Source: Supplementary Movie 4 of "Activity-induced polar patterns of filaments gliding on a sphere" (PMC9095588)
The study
A cell-free system. The authors enclose short actin filaments (typically about 0.6 µm) and myosin motor fragments (biotinylated heavy meromyosin) in giant lipid vesicles. The motors are tethered through streptavidin to the inner face of the fluid membrane and, fuelled by ATP, propel filaments along it. PEG pushes the filaments against the membrane. The authors ask how a closed, curved surface affects the collective organisation of the filaments.

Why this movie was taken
It is one of several confocal recordings of single vesicles used to study how streams (elongated groups of filaments moving together) interact. Encapsulated actin is 300 nM. The only label is Alexa Fluor 488 phalloidin on actin, shown in false colour from dark purple (low) to yellow (high); motors and membrane are unlabelled. Single panel: a z-projection of a confocal stack, flattening the curved surface into a disc. The printed clock, read as h:min:s, runs from 00:00:00 to 00:58:35 over 75 frames, about 47.5 s apart if evenly spaced. Scale bar 10 µm.

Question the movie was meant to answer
How do actin streams on the vesicle surface move and interact over time at this actin concentration?

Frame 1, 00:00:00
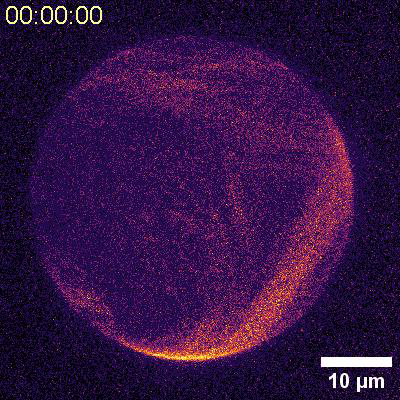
Heavy meromyosin motors, tethered to the inner face of a fluid lipid membrane, bind short actin filaments, hydrolyse ATP and drive each filament pointed end first, while PEG crowding keeps the filaments against the membrane. Because the anchors can slip in the lipid, part of each stroke is lost to dragging motors. In motility assays on flat surfaces, colliding filaments tend to align, and enough weak alignments build streams, polar if the filaments share a direction or nematic if they run both ways. Here the surface closes on itself: a stream has no edge to leave by and must meet itself or others, and a sphere cannot carry uniform alignment everywhere. The movie asks what streams do under those conditions.

The filaments are already collectively organised. In this vesicle, about 45 µm across, phalloidin-labelled actin is concentrated in a curved band several micrometres wide that sweeps along one flank to the opposite pole, far longer than any 0.6 µm filament, so it must contain very many of them. Fainter bands lie on the far side and elsewhere, with sparse filaments between. The brightest arc at the rim partly reflects membrane seen edge-on in projection. One frame cannot show the direction of travel or filament polarity.

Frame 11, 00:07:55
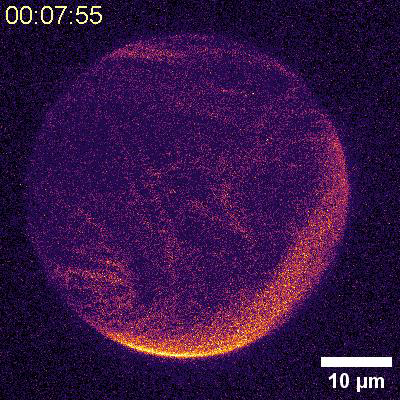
The main stream behaves as a stable traffic lane, while the smaller streams reorganise around it. Over eight minutes the dense actin band keeps its place along the flank and lower pole, but its straight inner edge bows toward the rim. Even with anchor slip, gliding filaments would probably cover many micrometres in this time, so the band most likely persists because filaments keep circulating along it or are replaced as they leave. Neither the flux nor its direction is resolved here.

On the opposite lower flank, a compact patch at the rim spreads inward from about four minutes and becomes a set of curved, hooked streaks, suggesting that filaments there are turning together. The broad upper band fades and leaves actin nearer the upper rim. Thin arcs across the middle bend and re-form within minutes, as expected for small groups that are easily deflected by collisions. Vesicle rotation could contribute to the shifts, but not readily to the patch's change of shape. Projection also overlays near and far membrane, so apparent crossings need not be encounters.

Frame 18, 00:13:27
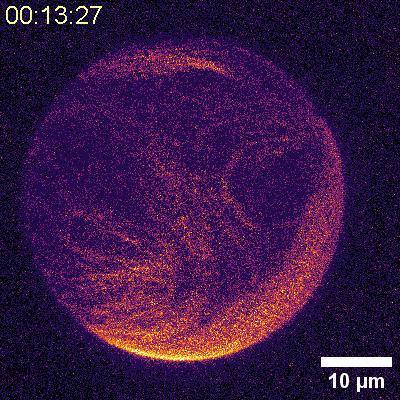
Actin is building up in the lower flank patch, which grows into a broad fan of roughly parallel streams. Its inner front advances about 6 µm toward the vesicle's middle in five and a half minutes, while its lower side fills the gap to the pole. From about ten minutes, streaks along the lanes shift mostly inward, so the fan is probably a polar stream gliding toward the middle, with alignment on collision sorting it into lanes. The main band keeps about 95% of its signal while actin over the whole imaged surface rises by about 17%. The band is therefore not the fan's main source; filaments probably also arrive from membrane or lumen the stack samples poorly.

A central stream sharpens until about eleven minutes, then frays as the fan's front reaches it. Collisions could scatter its filaments, if both lie on the same side of the vesicle. The stream near the upper rim extends by several micrometres, and streaks within it shift toward its tip by about 1.5-2 µm between frames, which fits polar gliding at roughly 30-50 nm/s. One kinked arc beside the centre lasts at least four minutes, so not all thin streams are as short-lived as I implied.

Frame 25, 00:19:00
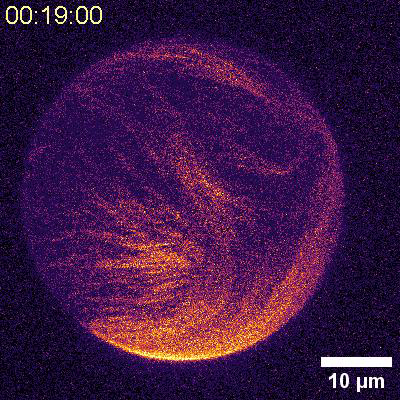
The fan has run into the actin curving past its front and is beginning to jam: its lanes keep arriving while the front nearly stalls. Streaks along the lanes shift inward by about 2 µm between frames, roughly 45 nm/s, yet the bright, tapered front stays within about 1 µm for some three minutes, then creeps about 2 µm further. Several lanes hook at this front, beside a diffuse band curving from the vesicle's middle toward the lower pole. From about 15 minutes alignment turns through 180° around the fan's tip, the pattern of a +1/2 topological defect, as expected where one stream meets another crossing its path. Filaments are probably crowded and turned there; whether they join the crossing band is not shown, and overlap of near and far membrane could mimic part of the junction.

The central stream re-forms as a broader, denser band while the fan remains, so any scattering was temporary, weakening my collision explanation. The kinked arc dissolves by about sixteen minutes, and a hooked stream later appears nearby. The upper stream lengthens about 6 µm along the rim toward the main band. Actin fills in inward from the lower pole as the main band's flank thins, but the total imaged signal also keeps rising, so redistribution alone does not explain the filling.

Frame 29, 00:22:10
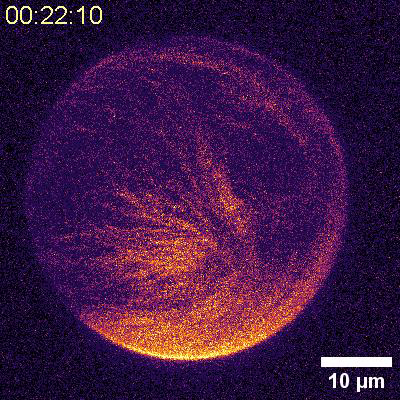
The central stream and the diffuse band beside the fan now look like one curved lane lying across the fan's path. Within about a minute the stream arcs continuously toward the actin-rich lower pole, then steepens by about 15° and shifts about 2-2.5 µm toward the main band's flank, its lower link fading. The fan's front follows by only about 1.5 µm in three minutes, although streaks along its lanes still move inward several times faster, so the jam persists. The fan's upper lanes flatten slightly instead of turning into the stream's direction, so the angle between the two widens, and a thin actin-poor gap still separates them. That argues against the lanes joining the band here. The fan might be pushing the stream ahead of it; vesicle rotation could carry both the same way, but would not turn their lanes in opposite senses.

Meanwhile the hooked stream disperses within two to three minutes, and the upper stream thins into faint arcs reaching farther around the rim. The main band's flank keeps dimming while the lower pole stays dense.

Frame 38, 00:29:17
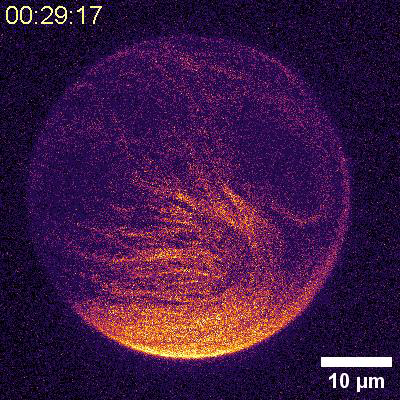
The fan, the curved lane and the lower pole now form one clear bend, so the 180° turn around the fan's tip, resembling a +1/2 nematic defect, has not resolved since the streams collided. From about 24 minutes an actin-poor notch recurs at that tip, and the lane wraps outside it from the vesicle's middle into the dense pole. A closed surface can require such defects, though whether filaments actually make the U-turn is unresolved. The front creeps about 3 µm until about 27 minutes and then stalls while its streaks keep changing, which supports continual filament turnover behind a jammed front. Net inward drift of the streaks is no longer detectable late in this interval, perhaps because filaments slow or scatter, or because the streaks change faster than they can be followed.

The fan separates into narrower lanes with clearer gaps, consistent with collisions sharpening alignment. The central stream frays above and tilts slightly toward the fan's direction, but about 45° still separates their lanes.

A thin side stream persists from the central stream toward the main band's flank for about five minutes and ends hooked upward. The upper stream splits into fine arcs, then disperses by about 27 minutes; the lower pole stays dense.

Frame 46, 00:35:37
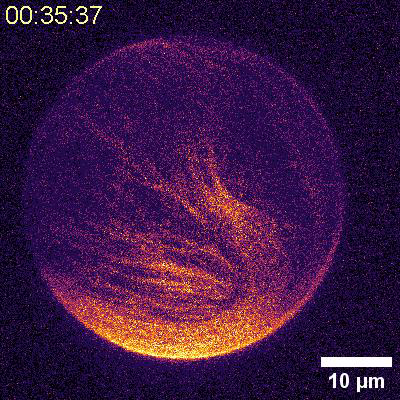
The fan is condensing while the hairpin around its tip persists, so the turn in filament alignment now looks like a lasting feature. The upper lanes thin from about 31 minutes, leaving a denser core tilted by about 10-15° toward the lower pole. By the end, faint curved streaks nest around its tip, which has moved about 2-3 µm poleward. That supports the +1/2-like pattern, probably maintained by aligning collisions as filaments turn over, but it still does not prove that individual filaments make the U-turn.

The central stream frays, then gathers several strands into a bright elbow at about 35 minutes, suggesting that groups merge and turn there. A thin streak about 20 µm long also reaches it from the fan's side, while the side stream toward the main band's flank disappears. The pole's dense actin spreads up the fan's flank as the opposite rim dims. Vesicle rotation could add to that shift and to the fan's tilt, but the central stream flattens by several degrees in the opposite sense. The two streams are therefore turning toward each other, as expected if collisions at their border align them.

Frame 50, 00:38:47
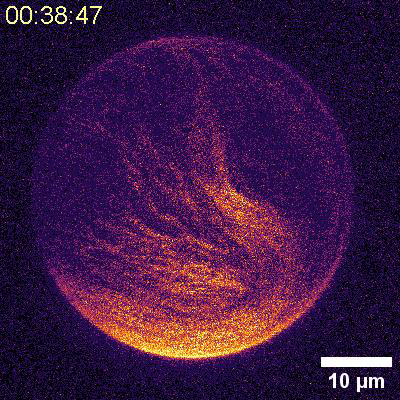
The stream's elbow is behaving like the hairpin: its shape stays put while the groups of filaments running through it change. The bend hardly moves in three minutes, but the strands above it are rearranged. By about 37 minutes they reach several micrometres farther toward the upper rim as separate lines, and by the end they are drawn into a narrower, curved strand. Below the bend the band stays broad and dense. Probably filaments merge or spread there as they glide, but the direction of travel is unresolved.

Short oblique lanes now occupy the space between fan and stream, with orientations grading from one to the other, as expected if aligning collisions smooth the mismatch. The fan's upper side refills, so the condensation I described was temporary. Its tip stays in place, and a curved actin-poor gap around it is sharpest at 38 minutes, then partly fills. Rigid vesicle rotation cannot explain a steady bend with changing strands, although projection may overlay lanes from opposite sides. The lower pole remains the main actin reservoir.

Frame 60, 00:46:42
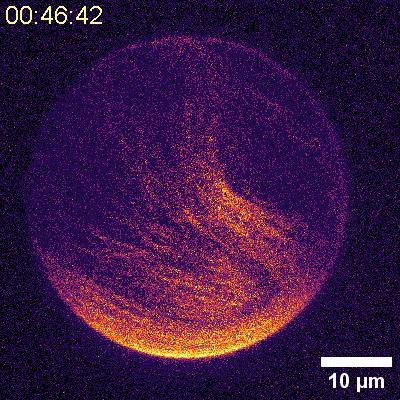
The bend and hairpin have outlasted another eight minutes of filament turnover, so the large-scale alignment is far more stable than the streams that form it. The elbow stays within about 1 µm, while the strands feeding it change: by 41-43 minutes several separate lanes converge on it from the upper side, then they fade into a diffuse cone. The band below it also loosens into strands.

The curved actin-poor gap around the fan's tip is clear at 41-43 minutes, blurs around 45, then reappears about 2 µm farther along. This supports a persistent +1/2-like turn, with flux around it still unresolved. Meanwhile the fan becomes more diffuse, and the angle between its lanes and the band below the elbow falls from about 20-25° to roughly 10-12°. The fan tilts a few degrees toward the pole while the band flattens, so each turns toward the other, as aligning collisions would produce and rigid vesicle rotation would not.

The lower pole remains densely filled. The general softening may partly reflect bleaching, so it need not mean that filaments have left the membrane.

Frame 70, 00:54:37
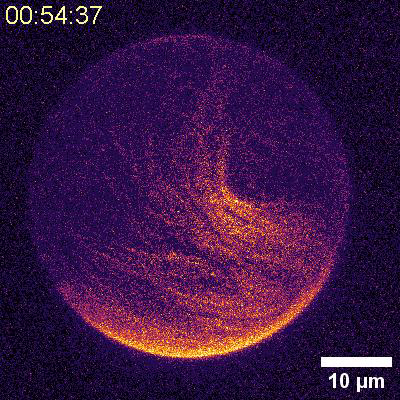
The two streams keep turning parallel without merging, while the elbow keeps its place and renews its strands. The elbow stays within about 1.5 µm, but the band below it swings another 5-10° toward the horizontal and widens into several lanes reaching the main band's flank. The fan's lanes do not flatten with it; they keep their slope or steepen slightly, so band and fan are now within about 10° of each other. The polar reservoir retreats about 3 µm from the fan-side rim while extending about 2 µm up the opposite rim. A small vesicle rotation could explain that shift and some of the band's swing, but not the fan's lanes, so local alignment is the likelier cause. The strands above the elbow loosen and finally sharpen into two narrow, nearly upright lines meeting a tighter bend, probably through filament recruitment and alignment.

The curved gap around the fan's tip is still visible at about 48 minutes, then fills as lanes spread toward the rim. The 180° turn in alignment does not vanish: its centre moves about 2-3 µm rimward, with band lanes curving over into the polar reservoir, though edge-on membrane makes it harder to judge there. An actin-poor seam still separates band and fan, so the jam has shifted and not resolved.

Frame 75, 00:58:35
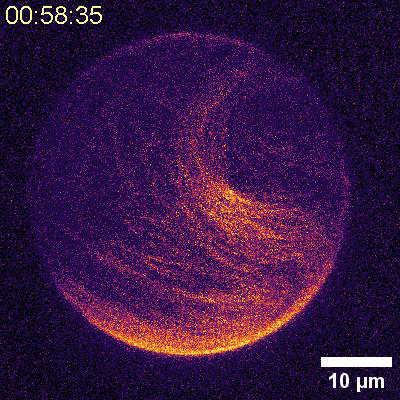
The bend is opening into a wide C-shaped turn, so the alignment pattern is still evolving after an hour. The elbow holds its place to within about 1 µm, but above it the two narrow lines spread into several parallel strands by 56 minutes, blur, then regroup into an arc curving toward the upper rim on the main band's side. Orientation now turns by roughly 110° around an actin-poor hollow, up from about 70°. Probably filaments kept entering and leaving while collisions realigned them along a new path. Rigid vesicle rotation fits poorly, because the polar reservoir barely moves.

Below, individual streaks change between successive frames, yet band and fan lanes increasingly resemble nested arcs and now run almost parallel, both sloping about 20° where they were about 45° apart half an hour ago. An actin-poor seam nevertheless remains between them, and alignment still turns through about 180° near the rim, as far as edge-on membrane allows it to be judged. Local alignment has reconciled the streams' directions without merging them.

Over the hour, streams shift, split and regroup within a slower-changing pattern whose +1/2-like turn moves but does not clear.

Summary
Membrane-tethered heavy meromyosin motors use ATP to propel short actin filaments along the inner face of the vesicle, while PEG holds them there. Collisions probably align neighbours, so filaments gather into streams that must meet on the closed surface. At 00:00:00 most of the concentrated actin lies in one curved band along a flank and the lower pole. From about 4 minutes a patch on the opposite flank grows, becoming a fan of parallel lanes by 13 minutes. Its lanes glide inward and meet actin curving past them, and from about 15 minutes alignment turns through 180° around the fan's tip, like a +1/2 topological defect. Streaks then move at roughly 45 nm/s, but the front creeps forward only about 6 µm in 14 minutes. By 29 minutes the fan, a curved central lane and the actin-rich pole form a hairpin, a jam that does not clear. From about 35 minutes the central stream bends at an elbow that stays nearly fixed while its strands change. The two streams slowly turn parallel; the 180° turn moves toward the rim after about 48 minutes, and a seam remains at 00:58:35 as the elbow opens into a C-shaped turn. Continual filament turnover probably underlies this slower-changing pattern.

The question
At 300 nM actin, two streams collide and jam instead of merging. Streams bend, fray and regroup over minutes, but the +1/2-like turn where they meet can be followed, with brief lapses, for over 40 minutes. In a companion recording at 150 nM, a similar turn disappears within about 30 minutes as two streams merge. Here the angle between fan and stream falls from about 45° near 00:29:17 to almost zero by 00:58:35. They turn in opposite senses, which rigid vesicle rotation cannot explain and aligning collisions could. An actin-poor seam still separates them, so alignment is not merger. The fan's lanes and the upper stream show a direction of travel early on; later flux, and whether filaments make the U-turn, are unresolved at roughly 47.5-second intervals with dense labelling. Projection hides which streams share a membrane face. One vesicle per condition cannot show how concentration matters.

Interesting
1. Imaged actin rises by about 40% in the first half hour, then falls by about 17%. The early gain far exceeds what the original band loses, so filaments probably arrive from membrane or lumen the stack samples poorly. The later fall may be bleaching. Dense actin at the lower pole suggests trapping by streams or uneven motors. The rise is clear, its cause is not; full-depth stacks, and motor and lipid labels, would test this.

2. The elbow stays within about 2 µm from about 38 minutes while its strands change. It could be a self-maintained turn or one pinned by a local membrane feature. I am fairly confident of the stability, but not of pinning. Sparse, differently labelled filaments, imaged faster, would show whether they pass through it; motor and membrane labels could reveal a pinning site.

3. The fan's tip resembles a +1/2 nematic defect from about 15 minutes, remaining near the rim at the end. A fully ordered closed sphere needs total charge +2, met by four +1/2 defects in microtubule-kinesin nematics on vesicles (PMC5121334), but here others could hide in actin-poor areas. Confidence is good until about 48 minutes and moderate near the rim. Mapping orientation on unprojected stacks would test this.

